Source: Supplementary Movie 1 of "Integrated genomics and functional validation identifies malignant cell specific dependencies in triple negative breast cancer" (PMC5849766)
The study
The authors look for genes that triple negative breast cancer cells depend on, deplete candidates by RNA interference in cultured cells, and examine one of them, the mitotic kinesin motor KIFC1 (HSET), in more detail, including by filming living cells as they divide.

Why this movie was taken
It is the control for films of cells depleted of KIFC1. The cells are MDA-MB-231, a human triple negative breast cancer line, carrying a doxycycline-inducible non-targeting shRNA, so KIFC1 is not targeted. They were given doxycycline for 72 h before filming. They express histone H2B tagged with mCherry, which marks DNA; it is shown here in grey as a single panel. Images were taken with a ×20 objective every 4 min for 50 h. This file is a cropped excerpt of 46 frames, with brightness and contrast adjusted to show a cell of interest. Frames are probably 4 min apart, but no clock or scale bar is visible in the first and last frames, and the excerpt's place in the 50 h is not stated.

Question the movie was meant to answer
How does the DNA of a control cell behave over time as the cell goes through division, and what is the outcome?

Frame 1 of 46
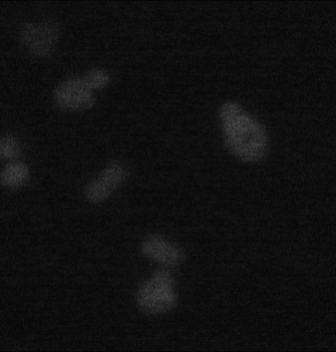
These MDA-MB-231 breast cancer cells carry H2B-mCherry, a histone built into nucleosomes, so the signal reports where the DNA is and how tightly it is packed; spindle, centrosomes, membrane and cytoplasm are invisible. In a normal division, condensin compacts the replicated chromosomes, the nuclear envelope breaks down, and spindle microtubules capture kinetochores and align the chromosomes at a metaphase plate. Once the spindle checkpoint is satisfied, APC/C triggers cohesin cleavage and the sister chromatids separate into two nuclei. KIFC1, a minus-end-directed kinesin, crosslinks and slides spindle microtubules and, in other cancer cells, helps cluster extra centrosomes into two poles. Here the shRNA is non-targeting, so KIFC1 should be present, and the film sets the baseline for timing, alignment and outcome.

All the cells are now in interphase, or at most on the verge of mitosis: their H2B is spread dimly through whole nuclei, with no compact plate or paired daughter masses. The large, isolated oval nucleus is probably the cell to follow. Its chromatin is faintly mottled with a smooth outline, so its envelope is probably intact. Its size would suit a G2 cell with replicated DNA, but a flatter or aneuploid nucleus could look the same. Some neighbouring nuclei touch or overlap, and whether these are recent sisters cannot be told.

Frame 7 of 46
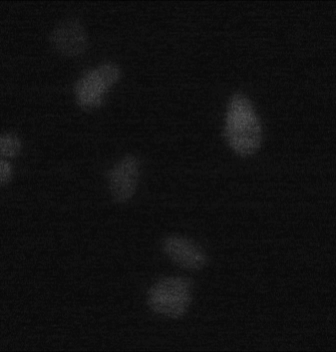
The cells remain in interphase and are crawling: over these roughly 24 minutes (if frames are 4 min apart) no nucleus compacts into chromosomes or splits. The neighbours' nuclei travel different distances, and the pair at the edge moves the opposite way, so this is mostly motility rather than stage drift. MDA-MB-231 cells are known to be highly migratory and mesenchymal, and actomyosin and microtubule motors acting through LINC complexes on the envelope probably drag and turn the nuclei. The small central nucleus changes from a slanted rod to a rounder form and then an upright oval, which fits a soft, deformable nucleus. The two lowest nuclei, which touched before, now have a gap between them, so they are separate nuclei.

The large nucleus turns by about 25° but barely changes place. Its outline becomes roughly a tenth smaller and its H2B a little brighter, while the edge stays smooth and the texture even. That could be early condensation before prophase, or simply a nucleus thickening, tilting or changing focus; its mitotic entry is not yet shown.

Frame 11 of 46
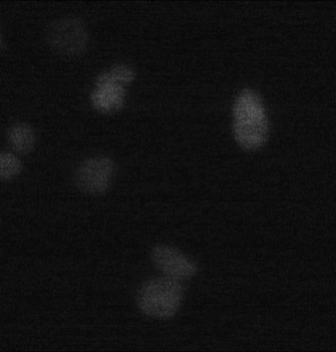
The cells stay in interphase and keep migrating, with no mitotic entry in another roughly 16 minutes. The large nucleus turns slightly more upright but keeps its smooth outline, even H2B texture and about the same size. Its signal rises only a little further, without visible chromosome condensation, which weakens the case for prophase, though G2 remains possible.

The small central nucleus and the edge pair travel in opposite directions, again pointing to individual crawling. The central nucleus rounds up and changes outline as it goes, probably under shifting cytoskeletal forces. The edge pair stay close together and are similarly small, so they could be recent sisters, but no division was seen. The two lowest nuclei come back into contact and now seem to overlap.

The upper elongated nucleus keeps the small side lobe it has carried since the film began, and at the end of this interval the notch between them sharpens while the larger lobe becomes the brighter one. Without prior condensation, this is not mitotic segregation; it is probably either a lobed nucleus deforming or two overlapping nuclei shifting against each other.

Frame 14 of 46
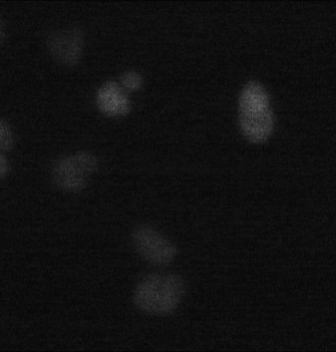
The cells remain in interphase, and over these roughly 12 minutes the clearest event is a change in nuclear shape. In the upper notched nucleus, the smaller lobe first stretches out on a neck, then ends as a small, dim ball barely touching the larger, rounder body, which now bulges on its far side. Neither part condensed, so this still isn't chromosome segregation. If the lobes share one envelope, cytoskeletal forces are probably squeezing chromatin through a constriction; a micronucleus or small second nucleus sliding out from an overlap would look similar, as H2B shows no envelope.

The large nucleus gains a shallow waist on one side, so its outline is no longer a smooth oval. Its H2B stays diffuse and its size about the same, so this is probably a fold or indentation, not prophase.

The lowest two nuclei separate again as the upper one moves off, confirming they are distinct. The edge pair slides partly out of the field, both nuclei still visible at its border, and the small central nucleus now travels the same way, having reached no lasting rounded mitotic state.

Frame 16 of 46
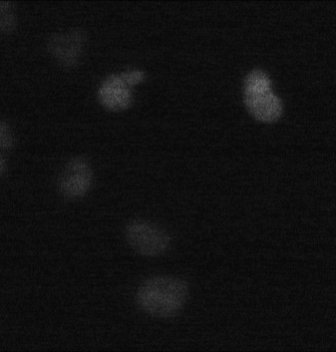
The large nucleus is being reshaped and displaced quickly, the strongest change in it so far. Over roughly 8 minutes it shortens, shifts and deepens its one-sided waist into a notch, giving a bean shape. The step-by-step deepening makes a real indentation more likely than a focus change. Its outline shrinks by about 15% and its H2B brightens by about a quarter, nearly all in the first 4 minutes and especially in the narrower lobe, but no separate chromosomes appear. The cell may be retracting and rounding before mitosis, making the nucleus shorter and thicker. In other cells, dynein gathers on the envelope in late G2 and prophase and helps break it down (PMC2850381), and its pull on microtubules near the centrosomes is thought to indent the envelope. Ordinary cytoskeletal squeezing during migration would look similar, so mitotic entry remains unproven.

In the lobed nucleus, the small ball lengthens into a bud still touching the main body, so it has not moved away; a shared envelope is possible but not shown. The lowest two nuclei move further apart, and only slivers of the edge pair remain in view.

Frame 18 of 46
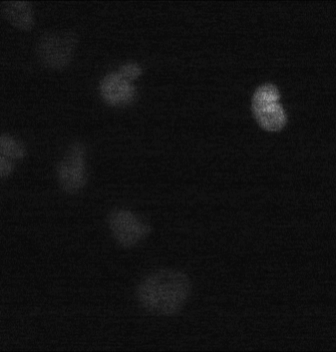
The large nucleus is now probably entering prophase: its chromatin becomes smaller in outline and clearly brighter, mainly in the last 4 minutes, when the outline shrinks by about a sixth and the mean signal rises by more than 40%. The neighbours do not brighten with it, so illumination is not the cause. Condensin compacting the chromosomes would do this. Packing alone should leave the total H2B signal unchanged, yet it also rises by about a fifth, so a nucleus thickening or coming into focus as its cell rounds up, or the display's adjusted tonal range, probably adds to the brightening. The strongest signal lies in grainy bands flanking the notch, which has sharpened into a cleft. This probably reflects chromatin stacked along a folded envelope plus early condensation; individual chromosomes are not resolved, and the still sharp, bean-shaped outline suggests the envelope has not broken down.

The nucleus also moves one way and then swings back further the other way, while its neighbours make no such jump. The cell may be releasing its adhesions and retracting before rounding.

The other cells remain in interphase and keep crawling. The edge pair moves back into the field, still touching, and the lobed nucleus keeps its bud, now broader against the main body.

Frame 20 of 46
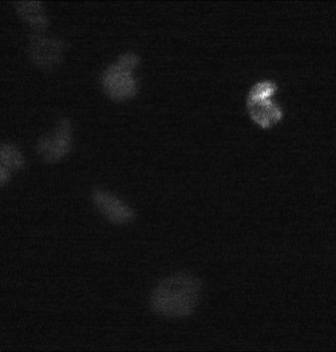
The large nucleus is now very probably in mitosis, passing from late prophase towards prometaphase. In the first 4 minutes part of the recent change reverses: the cleft becomes shallower, the outline grows back by nearly a fifth and the mean signal falls by about as much. Flexing or refocusing of the nucleus had therefore contributed to its brightening. Condensation itself has not reversed, since the chromatin stays uneven, with one strong patch beside the cleft. In the next 4 it turns coarse and patchy, its outline becomes ragged, and the cleft opens into a wide gap, leaving a C-shape. Neighbours stay dim and even, so condensin-driven compaction of this cell's chromosomes is the likeliest cause.

The smooth edge that suggested an intact envelope is going, so the envelope may just have broken down or be about to, though H2B cannot show this directly. The chromatin-free gap could hold a centrosome or young spindle, with microtubules and motors pushing and gathering chromosomes around it. The brightest bar, along one side of the gap, is probably chromosomes crowded together or seen edge-on in a fold. It is too early to call it a metaphase plate, as much chromatin still lies outside it.

The other cells remain in interphase and crawl. The lowest two nuclei move further apart, and the lobed nucleus keeps its bud.

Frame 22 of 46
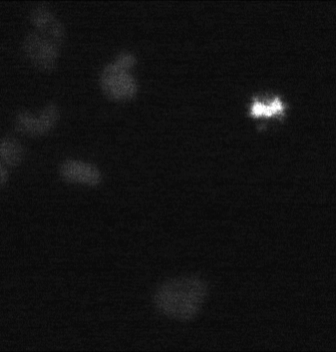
The cell is now clearly in prometaphase and is gathering its chromosomes towards a metaphase plate. In the first 4 minutes, the C-shape closes into an angular clump with ragged corners; in the next 4, most of the H2B condenses into a short, very bright bar. That fast change, with the neighbours still dim, fits spindle microtubules capturing kinetochores while motors and microtubule turnover move chromosomes towards the spindle middle. Envelope breakdown has therefore very probably happened. The bright bar seen earlier was not the plate, as the strongest signal moved to another part of the mass before this bar formed.

Alignment looks incomplete: a small, dim clump lies off one face and a fuzzy fringe off the other. These are probably chromosomes yet to congress, though protruding arms or out-of-focus chromatin could look similar. One bar suggests a bipolar spindle, but the poles are unseen and no sisters have separated.

The neighbours remain in interphase, and several keep crawling.

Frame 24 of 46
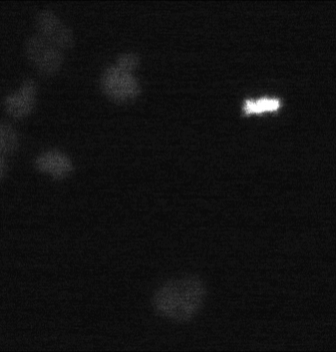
The cell has now reached metaphase: its chromosomes have gathered into a compact plate, seen edge-on. Within the first 4 minutes, the dim clump off one face disappears and the fuzzy fringe pulls in, leaving one straight, saturated bar. That supports reading them as late-congressing chromosomes, though a clump moving out of focus could look similar. The single straight plate suggests balanced pulls from two poles, so a bipolar spindle is likely. KIFC1 may help hold its poles together, but the film cannot show this.

Over the next 4 minutes, the plate holds, drifting slightly, with one end a little looser and wider. This is probably spindle rocking or kinetochore oscillation; no gap runs along the plate, so anaphase has not begun. The spindle checkpoint may still be waiting on a few attachments, or APC/C may be only starting to act.

The neighbours stay in interphase, and the two small nuclei near the edge pair crawl on, changing shape.

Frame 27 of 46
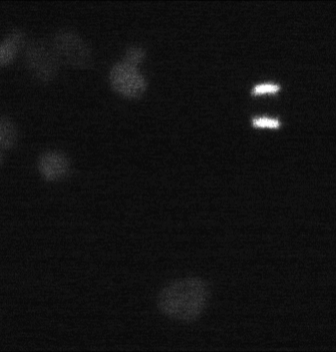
The cell has entered anaphase and split its sister chromatids into two sets. For about 8 minutes the plate stays whole, tilting one way and back, probably as cortical pulling on astral microtubules rocks the spindle. Within the next 4, it becomes two nearly parallel bars whose centres lie about four-fifths of a plate's length apart, so the earlier looseness at one end did not prevent alignment.

Such abrupt, whole-plate separation fits checkpoint satisfaction, then APC/C activating separase to cut cohesin everywhere at once. Kinetochore microtubules probably shorten while the spindle elongates, but without visible poles their shares are unknown. Each bar is only about two-thirds as long as the plate, as expected when chromatids converge on focused poles. The two sets match in size and H2B signal, confirming bipolar segregation; no lagging chromosome or bridge is visible, though a thin strand could be missed. Nuclear re-formation and cytokinesis are not yet shown.

The neighbours remain uncondensed in interphase and keep crawling and changing shape.

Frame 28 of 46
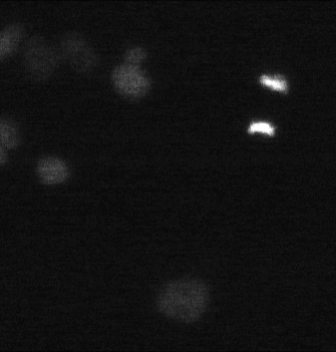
The cell moves into late anaphase, carrying its two chromatid sets further apart: the distance between their centres grows by about 40% in roughly 4 minutes. That is less than the initial split, so the fastest movement has probably passed. The spindle is probably still elongating, with midzone microtubules sliding and cortical dynein pulling on the poles, but a share from shortening kinetochore fibres can't be excluded.

The sets shift sideways in opposite directions, swinging the line between them by about 15°, so the spindle axis is rotating. The sets do not turn as one rigid body: the upper one turns by more than 20° the same way, while the lower one hardly turns. The lower set now bows with its hollow side facing outward, as expected when kinetochores are held at similar distances from one focused pole; this strengthens the case for bipolarity. Its sister looks slightly broader and dimmer, more likely from tilting or leaving focus than from early decondensation, since the other remains compact and bright.

No bridge or lagging chromosome is visible between them, and cytokinesis cannot be judged from H2B. The neighbours remain in interphase.

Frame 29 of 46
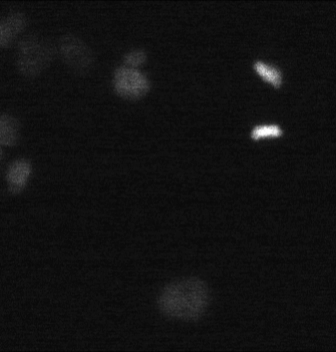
The cell is in late anaphase and probably passing into telophase. Its chromatid sets still move apart, their centres separating by another quarter in roughly 4 minutes, a slightly smaller step than the last, so elongation is slowing. The sets turn independently: the upper set tilts further while the lower turns the other way, leaving the two closer along one side, and the line between them swings back. The spindle may be bending or loosening as kinetochore fibres disassemble, with a cleavage furrow letting each future daughter turn separately; uneven furrowing could do the same, but neither is visible.

The lower set loses most of its outward hollow, which fits weakening pull towards one pole, or simply rotation. The upper set dims clearly and broadens a little, whereas the lower stays almost as bright and compact as before. Early decondensation of the upper set is possible, but a difference between sisters is explained more simply by tilt and focus. No bridge or laggard is visible, and nuclear re-formation is not yet shown.

Among the interphase neighbours, one small nucleus crawls quickly towards the field edge, lengthening as it goes.

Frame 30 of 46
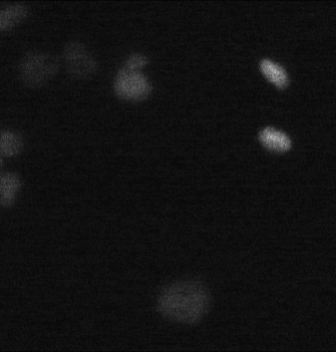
The cell is now very probably in telophase, with its two chromatid sets rounding into young daughter nuclei. The lower set changes most: in roughly 4 minutes its saturated bar becomes a broader, dimmer oval, while its sister gains rounder ends. The neighbours keep their brightness, so this is not fading illumination. The two sets now match closely in brightness and smoothness, which favours decondensation as CDK1 substrates are dephosphorylated. Nuclear envelopes are probably re-forming around them, though H2B cannot show this. A disc of chromatin tipping towards face-on would also broaden and dim, and the lower set does turn, so rotation may add to the speed.

The centres separate by only about another seventh, as separation keeps slowing. Both sets also shift sideways together, perhaps because the whole dividing cell moves. No bridge, laggard or micronucleus is visible, supporting balanced segregation; furrowing and abscission remain unseen.

The neighbours stay in interphase and keep crawling.

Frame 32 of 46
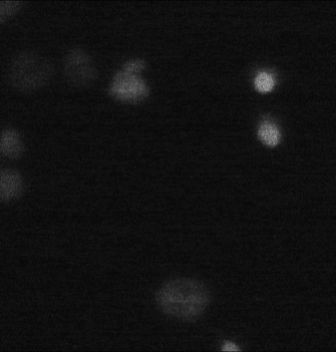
The cell is in telophase, and its daughter chromatin masses now move back towards each other: their centres close by just over a fifth, about three-quarters of it in the first 4 minutes and the rest more slowly. This ends anaphase elongation. The masses probably recoil because the spindle that held them apart is disassembling while the daughter cells reshape around them, though neither is visible. A division axis tipping out of the image plane would shorten the apparent gap too, and the new one-sided haze around each mass suggests chromatin at different depths.

The upper mass rounds into a small disc, while the lower swings upright and becomes plumper. Neither enlarges; the upper one's outline even shrinks. Rotation therefore explains more of the earlier broadening than I allowed, and decondensation is still limited, though envelopes may be re-forming. The masses remain separate and similar, with no visible bridge or micronucleus; cytokinesis is still not shown.

The established neighbours stay in interphase. A compact, fairly bright H2B mass enters at the lower field edge, but too little is visible to judge its stage.

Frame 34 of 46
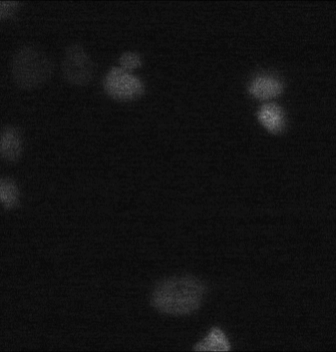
The daughter nuclei are now decondensing and expanding while they move back together, as expected in late telophase passing towards early G1. The upper mass widens by about half and dims, and the lower one enlarges less, dims slightly and turns mottled. With both now enlarging, decondensation gains support over the rotation I favoured last time, helped probably by nuclear import through re-formed envelopes and by flattening as the cells respread. The upper nucleus's lead may be real, or partly tilt and focus.

Their centres close by another 40%, mostly in the first 4 minutes, a faster step than any in the previous interval. Rearranging microtubules and daughter cells drawing in around the midbody could bring the nuclei together. The polar cortex is an unlikely driver, because in other cells its actomyosin is already lost while the spindle elongates (PMC8490981). Furrow regression, giving one binucleate cell, would look similar. A narrow dark gap shows that the nuclei remain distinct, but not that cytokinesis succeeded.

The lobed nucleus's bud rounds up behind a sharper neck. The nucleus entering at the lower edge is angular and broad, probably a crawling interphase nucleus.

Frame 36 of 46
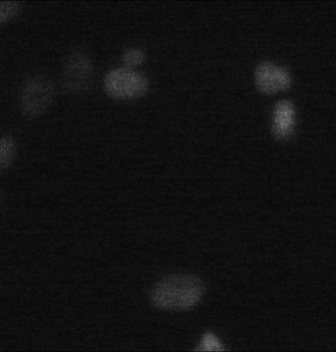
The daughter cells are now probably respreading and crawling apart as they enter early G1. Their nuclei reverse the earlier approach: the distance between centres grows by about 40% over roughly 8 minutes, mostly in the last 4, and the dark gap widens. This makes the furrow regression I raised less likely, since nuclei in one binucleate cell would usually stay close. H2B still cannot show abscission, and in other human cells the bridge can take about an hour to be cut (55 min in one filmed control cell, PMC10390626).

Both nuclei keep dimming. The upper one enlarges and gains a shallow notch, while the lower one narrows and lengthens roughly along the line of separation, as if its cell were pulling it that way through cytoskeletal links. The notch may reflect uneven expansion or pressure near a centrosome. No micronucleus or chromatin bridge is visible.

Among the interphase neighbours, the small nucleus that had crawled quickly to the field edge now leaves, while one nucleus of the edge pair stays at the border. The lobed nucleus keeps its bud.

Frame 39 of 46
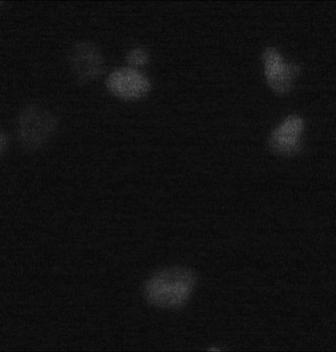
The daughter cells are probably respreading and crawling apart in early G1, and their separation is speeding up. Their nuclei's centres end about half as far apart again after roughly 12 minutes, with little change at first and the largest step in the last 4. This further weakens the case for furrow regression. No chromatin strand stretches across the widening gap, supporting clean segregation, although a thin bridge or an uncut midbody could go undetected.

The lower nucleus, slower to decondense, now catches up: it stays narrow and bright at first, then broadens and dims to roughly match its sister. Chromatin decompaction, nuclear import and cell flattening probably all contribute. The upper nucleus elongates, its notch deepening between a denser lobe and a dim side bulge. Cytoskeletal pulling on a soft new envelope could cause this; the bulge looks continuous with the nucleus, but an overlapping micronucleus can't be excluded.

The interphase neighbours keep crawling, and the lobed nucleus keeps its bud.

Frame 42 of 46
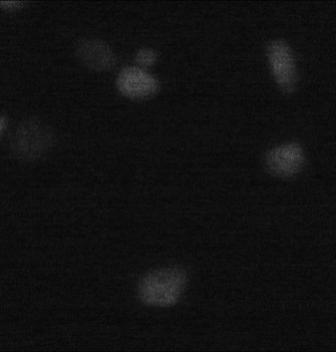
The daughter cells are probably still crawling apart in early G1, with the lower one doing most of the moving. Over roughly 12 minutes their nuclei's centres end about 45% further apart, in uneven steps, while the upper nucleus stays nearly in place. Pulling by one respreading, migrating cell fits this better than a spindle pushing both, and the wide gap makes a single binucleate cell still less likely. Abscission itself remains unseen.

Both nuclei are settling into interphase shapes. The upper one's side bulge is drawn in and its notch smooths out, leaving a long oval with no detached fragment. That favours a fold of one nucleus over the micronucleus I could not exclude, though overlap could still hide one. The lower nucleus rounds out, but its size and brightness barely change and still match its sister's, so most of the decondensation this film can show is probably complete.

The lobed neighbour's bud travels with its main body by about the same distance, suggesting they share a cell and perhaps an envelope.

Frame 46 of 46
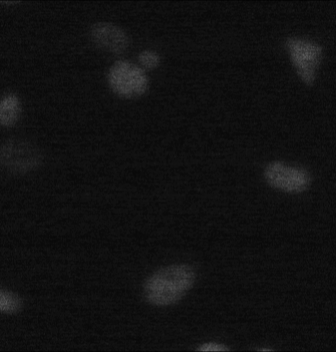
The daughter cells are probably still crawling apart in early G1, and now both move: over roughly 16 minutes their nuclei's centres end more than a quarter further apart, with the steps growing larger. The upper nucleus, almost stationary before, changes from a long oval to a wedge tapering toward its sister. Cell spreading away from the sister probably stretches its soft nucleus; tension from a persisting midbody bridge could do the same. The lower one flattens into an oval across the line of separation, so it is no longer being drawn out along it.

The outcome is one bipolar division into two similar nuclei, with no visible micronucleus or bridge. Probable envelope breakdown to anaphase took about 20–32 minutes at 4 minutes per frame, because breakdown can only be placed between frames 19 and 21. Two daughter cells are very likely, though abscission is unseen, and one control cell cannot show what KIFC1 contributes.

The lobed neighbour's bud swings by roughly 15° around its main body at nearly constant distance, again suggesting a tether.

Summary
This MDA-MB-231 cell completes one bipolar chromosome segregation; times assume 4 min per frame. For most of the first hour its H2B stays diffuse, as in interphase. From about 56 min the nucleus shrinks and brightens a little as a notch deepens in its side, and at about 68 min the chromatin brightens sharply around a cleft, probably as condensin compacts chromosomes in prophase. Part of that brightening reverses 4 min later, so nuclear flexing or focus contributed. By 76 min the outline is ragged and by 80 min the chromatin is an angular clump, suggesting envelope breakdown. Spindle microtubules, unseen here, would then capture kinetochores and bring the chromosomes together; most have gathered into a bar by 84 min, and the plate is compact by 88 min. The plate is still whole at about 100 min but split by 104 min, as expected when the checkpoint is satisfied and separase cuts cohesin. The chromatid sets move apart until about 116 min, recoil towards each other until about 132 min while decondensing, then separate again as the daughters probably respread and crawl. By 180 min the nuclei lie roughly four times as far apart as at 132 min. The neighbours seen throughout stay uncondensed and migrate.

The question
The control cell's DNA condenses (frames 18–20), aligns into one plate (22–26), splits into two similar sets (27–28) and decondenses into two interphase-like nuclei (30–46). Probable envelope breakdown to anaphase took about 20–32 min. No lagging chromosome, bridge or micronucleus is visible, although a thin strand or small fragment could be missed. The movie answers clearly for DNA behaviour, and only partly for the final outcome: two daughter cells are very likely, because their nuclei move far apart, but H2B shows neither furrowing nor abscission. The paper's film of a KIFC1-depleted cell whose cytokinesis fails gives a contrast: its condensed chromatin stays in one mass for about 18 frames, against six or seven here, then splits three ways, and the masses come back together and end close. Spindle poles are unseen, and KIFC1's role needs comparison of many depleted and control cells.

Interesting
First, the nucleus indents before it condenses (frames 14–20), and the notch opens into a chromatin-free gap. Centrosomes and dynein may be pushing into the envelope, but ordinary deformation during migration could do the same. The indentation is fairly certain, its cause is not. Film centrosomes and a lamin marker, then inhibit dynein.

Second, a neighbour's bud stays beside its main nucleus for the whole film, changing from stretched lobe to small ball and swinging around the nucleus. It could be a nuclear bleb or a tethered micronucleus left by an earlier faulty division. I am fairly confident the two share a cell, but not an envelope. Image lamin and an import reporter in 3D, and bleach one lobe to see whether free nuclear protein exchanges.

Third, the sister nuclei recoil to less than half their greatest distance (frames 30–34), and the upper one expands first (frames 32–36). Loss of the spindle that held them apart, with daughter cells drawing in around the midbody, could explain the recoil, and unequal import or respreading the lag; tilt and focus could mimic both. My confidence is moderate for recoil, low for asymmetry. Measure nuclear volumes in 3D with membrane, microtubule and import markers across many divisions.

